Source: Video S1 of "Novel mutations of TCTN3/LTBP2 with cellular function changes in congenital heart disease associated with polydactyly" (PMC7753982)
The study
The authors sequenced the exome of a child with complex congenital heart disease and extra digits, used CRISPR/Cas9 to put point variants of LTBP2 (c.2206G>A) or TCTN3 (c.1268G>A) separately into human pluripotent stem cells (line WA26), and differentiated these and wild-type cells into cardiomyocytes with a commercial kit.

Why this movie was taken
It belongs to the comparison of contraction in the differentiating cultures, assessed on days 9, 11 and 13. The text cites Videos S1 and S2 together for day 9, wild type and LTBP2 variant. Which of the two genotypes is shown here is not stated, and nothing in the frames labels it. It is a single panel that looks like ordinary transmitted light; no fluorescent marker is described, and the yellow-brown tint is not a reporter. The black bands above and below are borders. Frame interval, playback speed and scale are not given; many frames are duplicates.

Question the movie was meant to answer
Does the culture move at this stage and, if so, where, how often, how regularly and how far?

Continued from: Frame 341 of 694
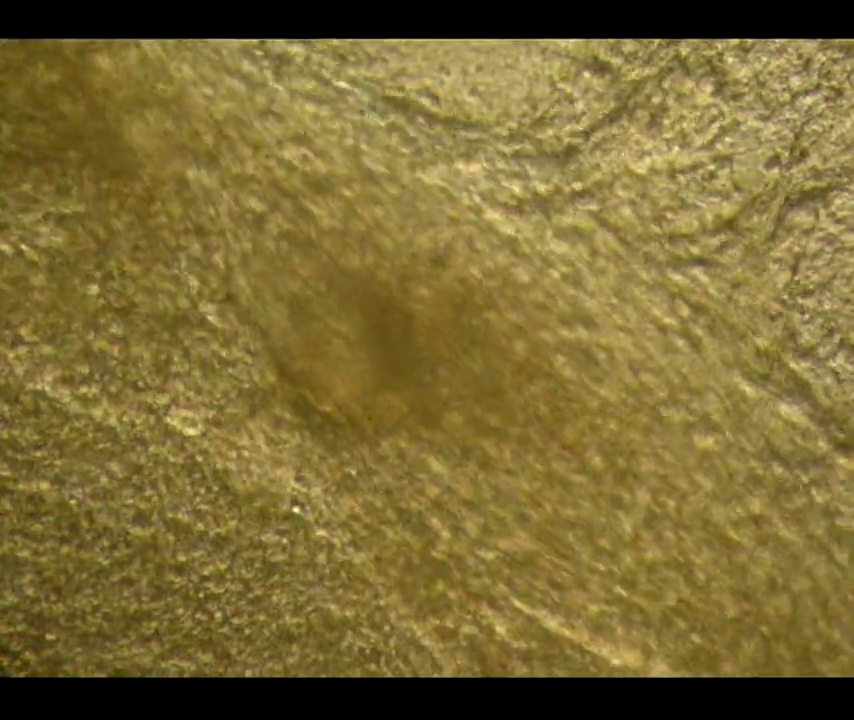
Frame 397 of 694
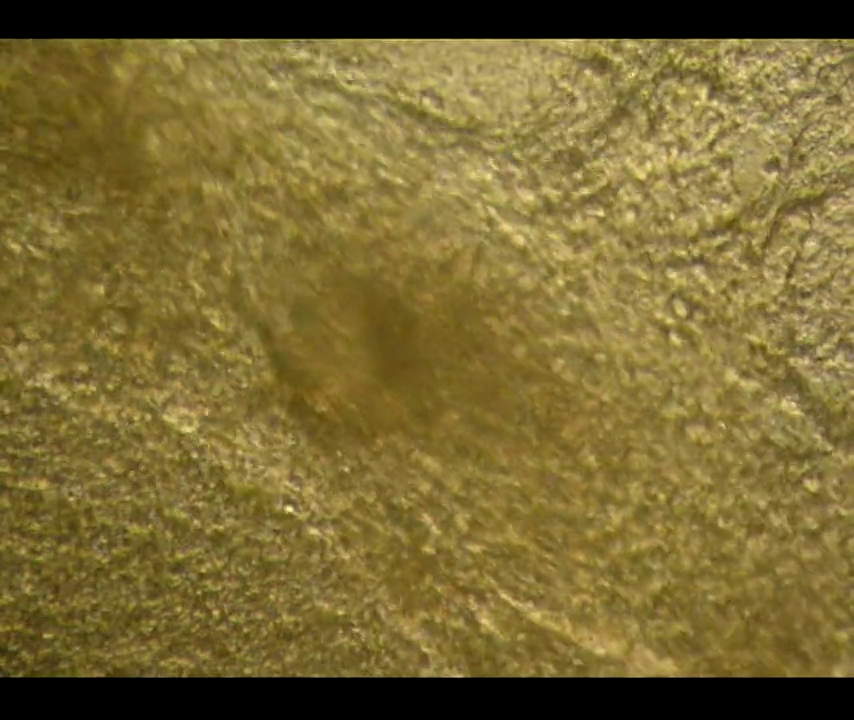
The culture finishes its seventh beat and contracts again. The mounds recoil through rest, reach full overshoot by about frame 360 and glide back, with about half of that still to go at 369, coming to rest by 377 to 379. They stay there until about 388. The next pull begins near 389 and peaks at about 394, so frame 397 already shows early recoil. Seven cycles average about 55 frames, so one steady pacemaking source remains the simplest reading.

At 397 the corner mound has slid back further than the central one, narrowing the gap between them, whereas at 341 it was ahead and the gap was wide. Cardiomyocytes toward the corner therefore probably shorten and relax first, while others still hold tension.

Tissue on the opposite flank does not retrace its path. A distinct bright point there is displaced sideways, away from the central mound, at 397 and 350 compared with 341, and swings back by about 360. Such a loop would fit differently oriented cardiomyocyte groups shortening in sequence, although unevenly anchored, viscous tissue could also produce it.

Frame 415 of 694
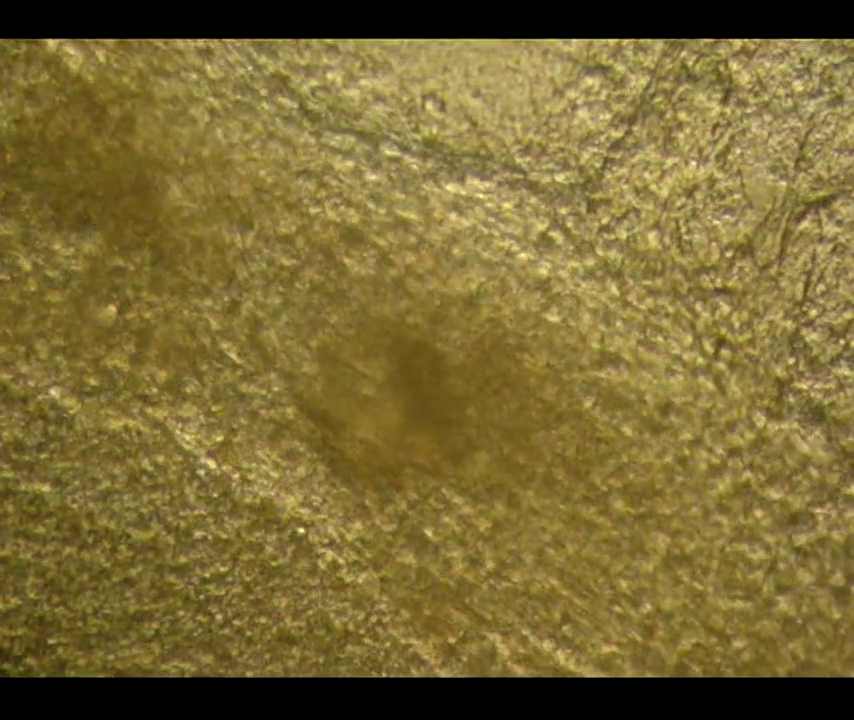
The culture relaxes from the pull caught near its end at frame 397, and passes beyond rest once more. The corner mound crosses its resting position by about 400, the central mound near 402 and far-flank cells around 405. By 409 the corner and central mounds are close to full overshoot, and by 415 they are beginning to turn back, while the far flank is just reaching its limit.

The course repeats the earlier beats, as expected if calcium is removed at a similar pace each time. The crossing of rest again points to an opposing pull, probably from cardiomyocytes activated later, since damped recoil alone should stop at rest.

The corner mound travels ahead of the central one, so tissue between them is squeezed further up to about 409, then starts to lengthen by 415. The bright point on the opposite flank returns by about half as far as the central mound. The curved band shifts and its outline softens, consistent with changing load on the tissue around it.

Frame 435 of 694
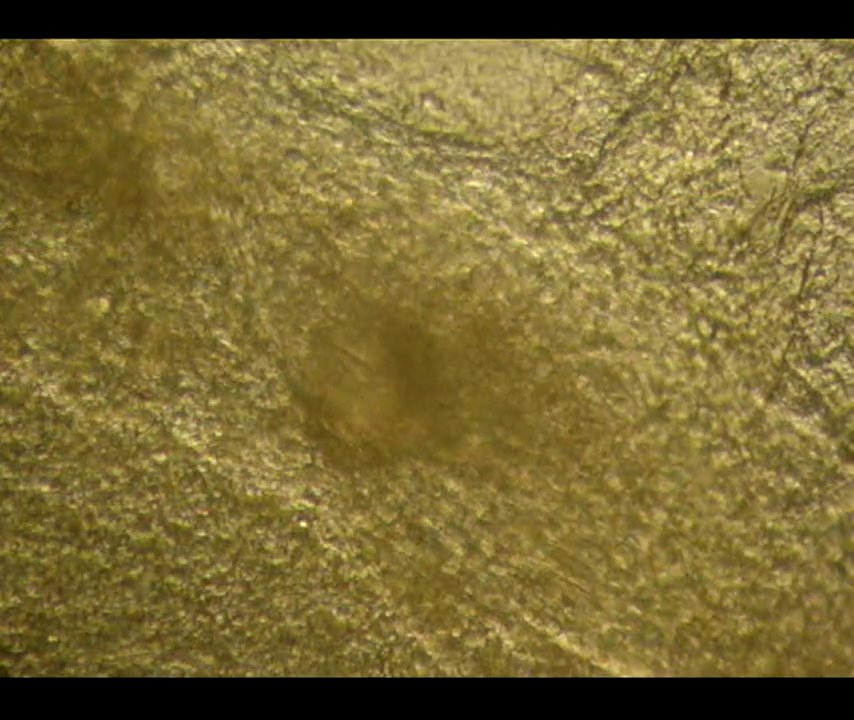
The culture glides back from its overshoot to rest. The tissue is already moving toward the corner by frames 415 to 417, goes fastest at about 421 to 427 and has almost stopped by 433 to 435. It ends at the same resting position as in earlier cycles, so this slow return remains tied to the main beat.

The corner mound travels further than the central one, so the squeezed tissue between them lengthens back to its resting length, while cells on the opposite flank move much less. Even at its fastest, the central mound moves at only about a quarter of the speed of its recoil after a large pull. A slow, smooth end to the cycle fits cardiomyocytes relaxing as calcium falls and the loaded matrix drawing the sheet back, better than a separate group starting to shorten.

No recoil follows by frame 435, which also argues against a brief weak beat. The next pull is not yet due.

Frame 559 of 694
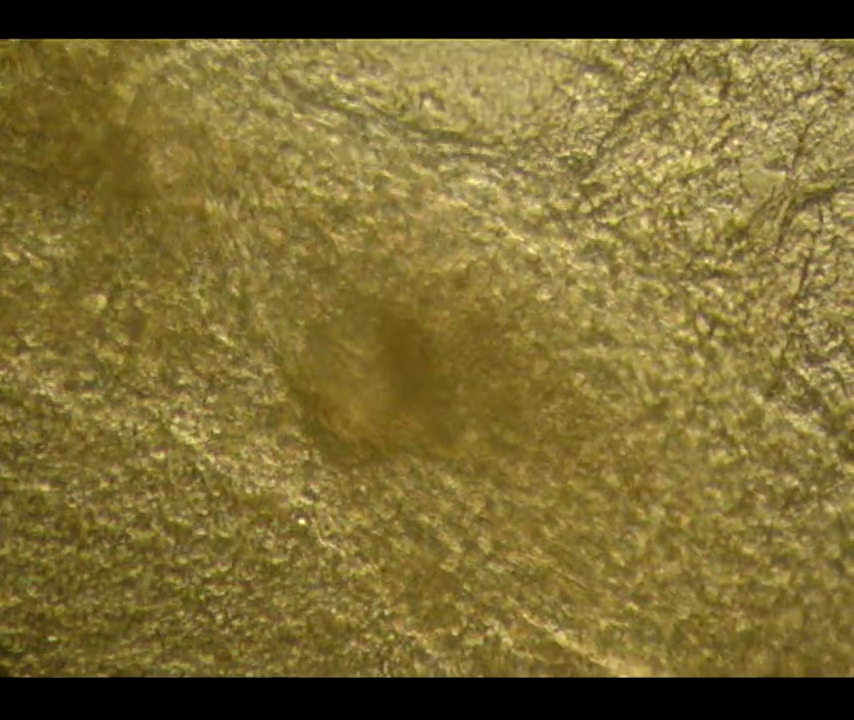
The culture keeps its beat. It is pulled toward the corner from about frame 447 and again from about 502, and a third pull is just beginning at 559. In the second of these the pull peaks near 507, the central mound passes back through rest at about 515 and reaches full overshoot by 525. It turns without pausing, is halfway back by about 535 and comes to rest by 545 to 547.

The intervals here are 58, 55 and 56 frames, and all intervals so far lie between 52 and 58, averaging 55. This fits stable spontaneous pacing with small beat-to-beat variation. Resting positions match those before earlier beats, so the culture shows no cumulative displacement.

The overshoot has the same size and delay after each pull, so whatever draws the tissue outward is locked to the beat. Later-contracting cardiomyocytes on the far side of the corner mound probably supply it and then relax. At 559 tissue between the mounds is smeared and both mounds have started toward the corner, the onset of the next shortening.

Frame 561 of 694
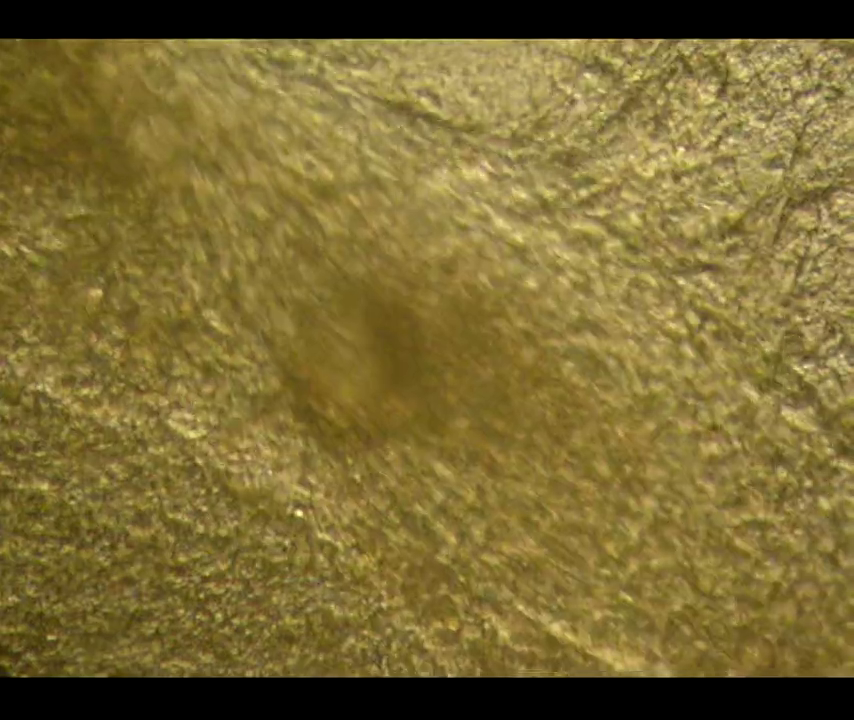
The culture is in the middle of a pull whose onset was caught at frame 559. The central mound jumps obliquely toward the corner by frame 561, to a little over half the displacement at which earlier pulls peaked, so shortening is still under way. In earlier beats it took about five frames from onset to peak, as expected if coupled cardiomyocytes release calcium nearly, but not exactly, together. No recoil has begun.

The onset comes about 56 frames after the last one. Ten cycles average about 55 frames, so pacing remains steady.

The corner mound has moved further than the central one, by about half as much again. The bright point on the opposite flank follows by a little under half, and the sheet further out hardly at all. As at frame 341, the tissue between the mounds is being stretched, so the main pull probably arises in or beyond the corner mound and the mounds are not yet drawn together.

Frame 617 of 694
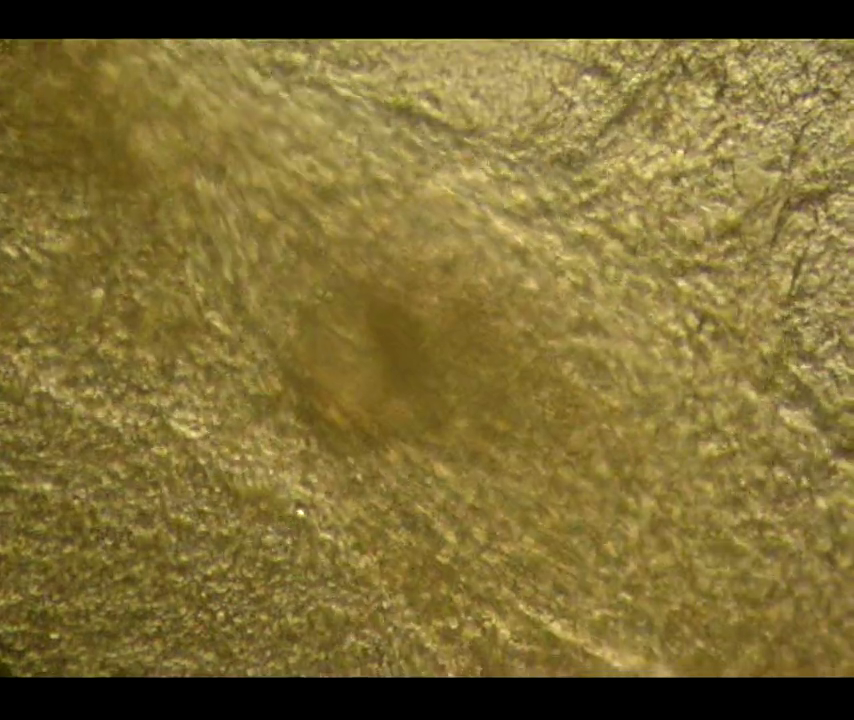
The culture completes its eleventh beat and starts the next. The pull peaks at about frame 563 and recoil follows: the corner mound is past its resting position by 569, the central mound by 571. Full overshoot comes at about 579 to 581. The tissue then glides back smoothly, is nearly at rest by 597 to 599 and stays there until a new pull begins near 614. This onset comes 56 frames after the last, keeping the average near 55, as expected from one stable spontaneous pacemaking source.

Frames 561 and 617 both catch the middle of a pull and show almost the same tissue positions, so successive beats begin in closely similar ways.

At about 570 the corner mound has slid back further than the central one, narrowing the gap, while the bright point on the opposite flank swings sideways, away from the central mound. Both repeat what frame 397 showed. Cells near the corner may therefore release first while others still hold tension, which favours staggered activation or relaxation over random slippage, though uneven anchorage could also produce it.

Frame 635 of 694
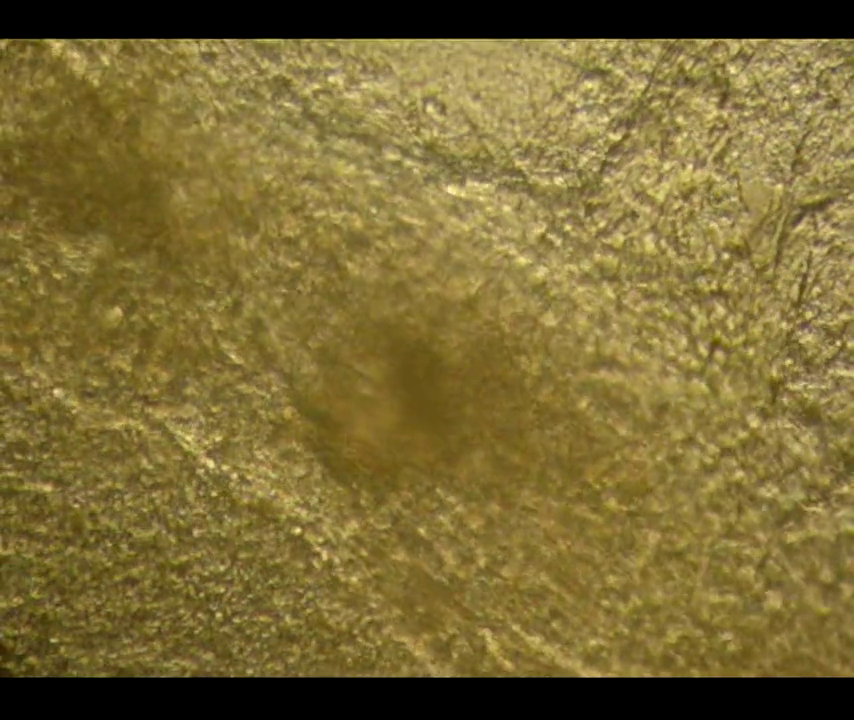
The culture completes the pull begun near frame 614 and relaxes from it, with its two mounds out of step. The pull was still rising at 617 and peaks at about 619. The corner mound then recoils fastest, passing its resting position by about 624. The central mound is only halfway back at 623 and crosses near 627, and far-flank cells cross around 630. By 635 both mounds are close to full overshoot.

Cardiomyocytes toward the corner probably shorten and shed tension first, while cells around the central mound and far flank still hold theirs, whether through later activation or slower calcium removal. That residual tension could be what carries the tissue past rest as the corner side lets go.

The gap between the mounds is widest during the pull, then narrows throughout the recoil. Meanwhile the bright point on the opposite flank moves sideways, away from the central mound, up to about 629, then starts to swing back. The same loop in successive beats argues for a fixed activation or loading sequence, though uneven anchorage still fits.

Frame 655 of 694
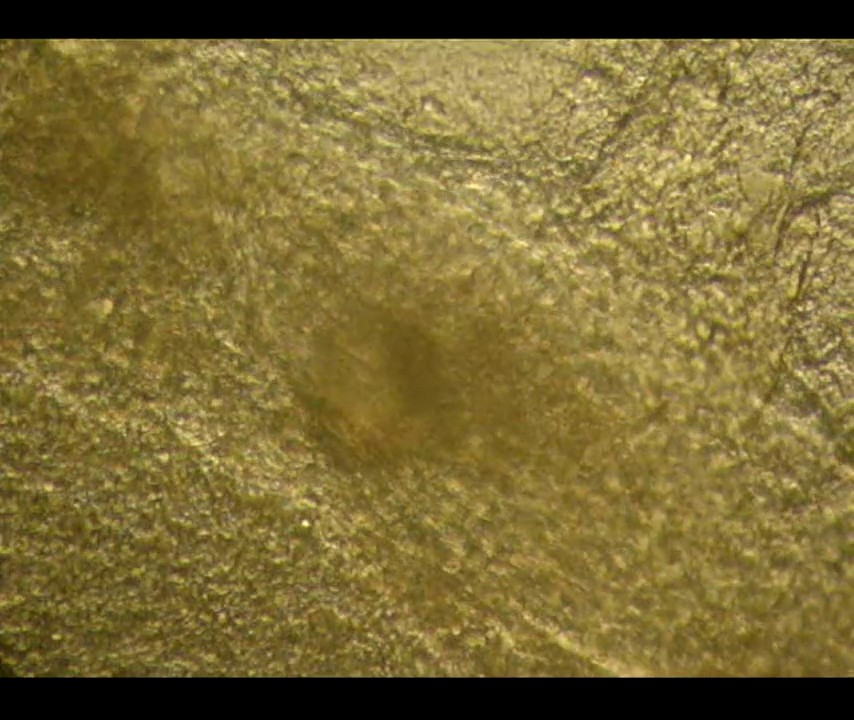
The culture glides back from its overshoot to rest. The tissue turns at about frames 637 to 639, moves fastest around 645 to 651 and has nearly stopped by 655. The delay after the last pull matches earlier cycles, so this return remains tied to the main beat. The next pull is not yet due.

The corner mound travels further than the central one, so the squeezed tissue between them regains its length. The bright point on the opposite flank moves sideways, toward the central mound, which brings it back from the displacement it acquired during the recoil. The flank and the mounds therefore relax together along different paths, as expected if the cells that had drawn the tissue outward now let go. A second group actively shortening and holding is not needed to explain it, though these frames cannot exclude one.

The opposite flank and corner mound come to rest a few pixels from their earlier resting places, a much smaller shift than any beat. Slight movement of the dish or slow change in the tissue could cause it.

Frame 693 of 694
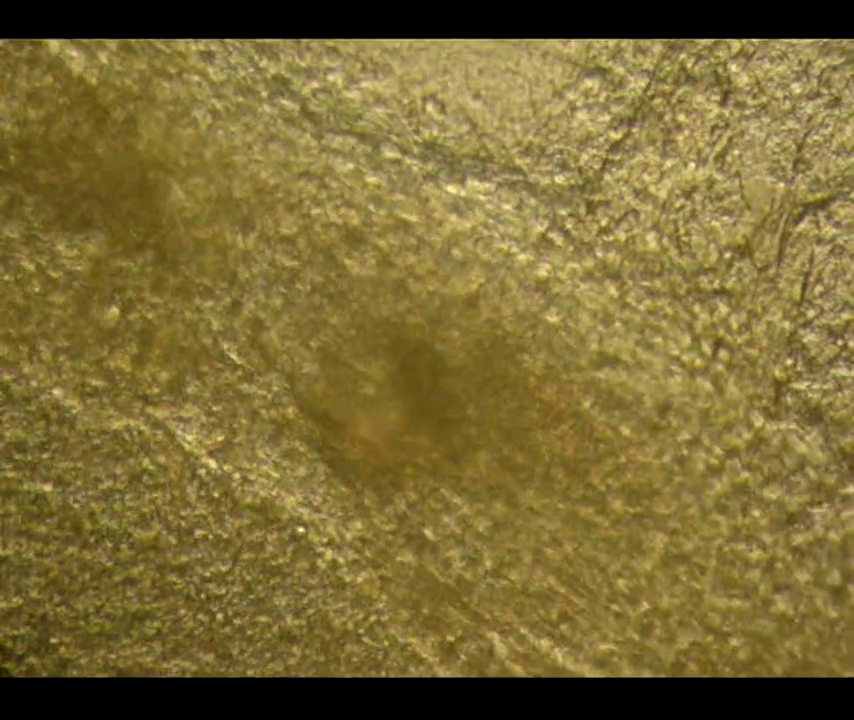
The culture contracts once more and relaxes. Its cells rest through about frame 667, are pulled toward the corner from about 668, peak near 673 and pass back through rest at about 681. The onset comes 54 frames after the last. Thirteen beats have now started at intervals of 52 to 58 frames, averaging 55, so steady spontaneous pacing of coupled cardiomyocytes remains the simplest reading.

At 693 the central mound and far flank are at full overshoot, while the corner mound has just begun to turn back. The bright point on the opposite flank has been moving sideways toward the central mound since about 687. It did the same at this phase of earlier beats, so the slow return to rest is starting, in different places at slightly different times. Staggered relaxation of the cardiomyocytes would explain that, but uneven anchorage fits too.

Overall, the culture beats regularly, each beat being a fast pull, an overshoot and a slow return to rest. Beats per minute, true distance, the pacemaker's location and any LTBP2 effect remain undetermined.

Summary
The culture is a dense, mounded sheet of stem cell derivatives that contracts rhythmically. Presumably, spontaneous depolarisation triggers calcium release in coupled cardiomyocytes. Their shortening drags neighbouring cells through adhesions and matrix, then calcium removal and elastic recoil return the tissue.

There are 13 pulls, starting from about frame 6 to frame 668. Each follows the same course. The tissue is pulled toward the corner and peaks about five frames after onset. It recoils, crosses its resting position about 13 frames after onset at the central mound, and overshoots by nearly half the size of the pull at about 23 frames. It then glides back smoothly, is nearly at rest by about 40 frames, and stays there until the next pull. There is no separate mid-cycle twitch.

The corner mound moves first and furthest in every pull and leads the recoil, followed by the central mound, the far flank and the bright point on the opposite flank. Resting positions agree closely from beat to beat, with only a shift of a few pixels before the last two beats.

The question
The movie answers partly. The culture clearly moves: the corner mound, central mound and far flank travel furthest, the creased tissue less, and the smooth thin area hardly at all. The opposite flank moves from about a fifth to just over half as far as the central mound. Pulls recur every 52 to 58 frames, averaging 55, with no skipped or extra beat and similar excursions each time. Rhythm is therefore regular.

From full pull to full overshoot, the central mound travels about 6 to 7% of the field's width. Beats per minute and true distance cannot be given without timing and scale. Movement does not locate the contracting cells or pacemaker. The companion day 9 movie, also without a genotype label, shows a sparser culture in which movements of under about 1% of the field's width converge on one cluster at less even intervals. With one field of each, unknown genotypes and unmatched cell density, the two movies show no LTBP2 effect.

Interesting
1. Tissue overshoots its resting position in every beat, then returns slowly. Heavily damped tissue should not cross rest by itself, so a later-contracting, opposing cardiomyocyte group probably pulls it outward. The pattern is certain; the cause is not. Calcium imaging with motion tracking would show whether a second group fires. Blocking contraction with blebbistatin would separate electrical timing from mechanics.

2. The gap between the mounds widens during the pull, then narrows as the corner mound recoils first, while opposite-flank tissue swings sideways in a loop. This suggests that shortening starts in or beyond the corner mound and that activation or relaxation is staggered. In other stem cell-derived cardiomyocyte sheets, contraction and relaxation waves started from different sites even though excitation spread in one direction [PMC7511828]. I am confident of the sequence, but unsure of its cause. Voltage mapping could reveal conduction delay, and a gap junction blocker should alter the sequence if delay matters.

3. The curved band and creased tissue shift with every beat while the smooth area beyond hardly moves, so probably passive tissue at this boundary is loaded repeatedly. Traction force microscopy, with troponin and fibrillin staining in known genotypes, could separate contracting from dragged cells and test whether LTBP2 alters force transmission.

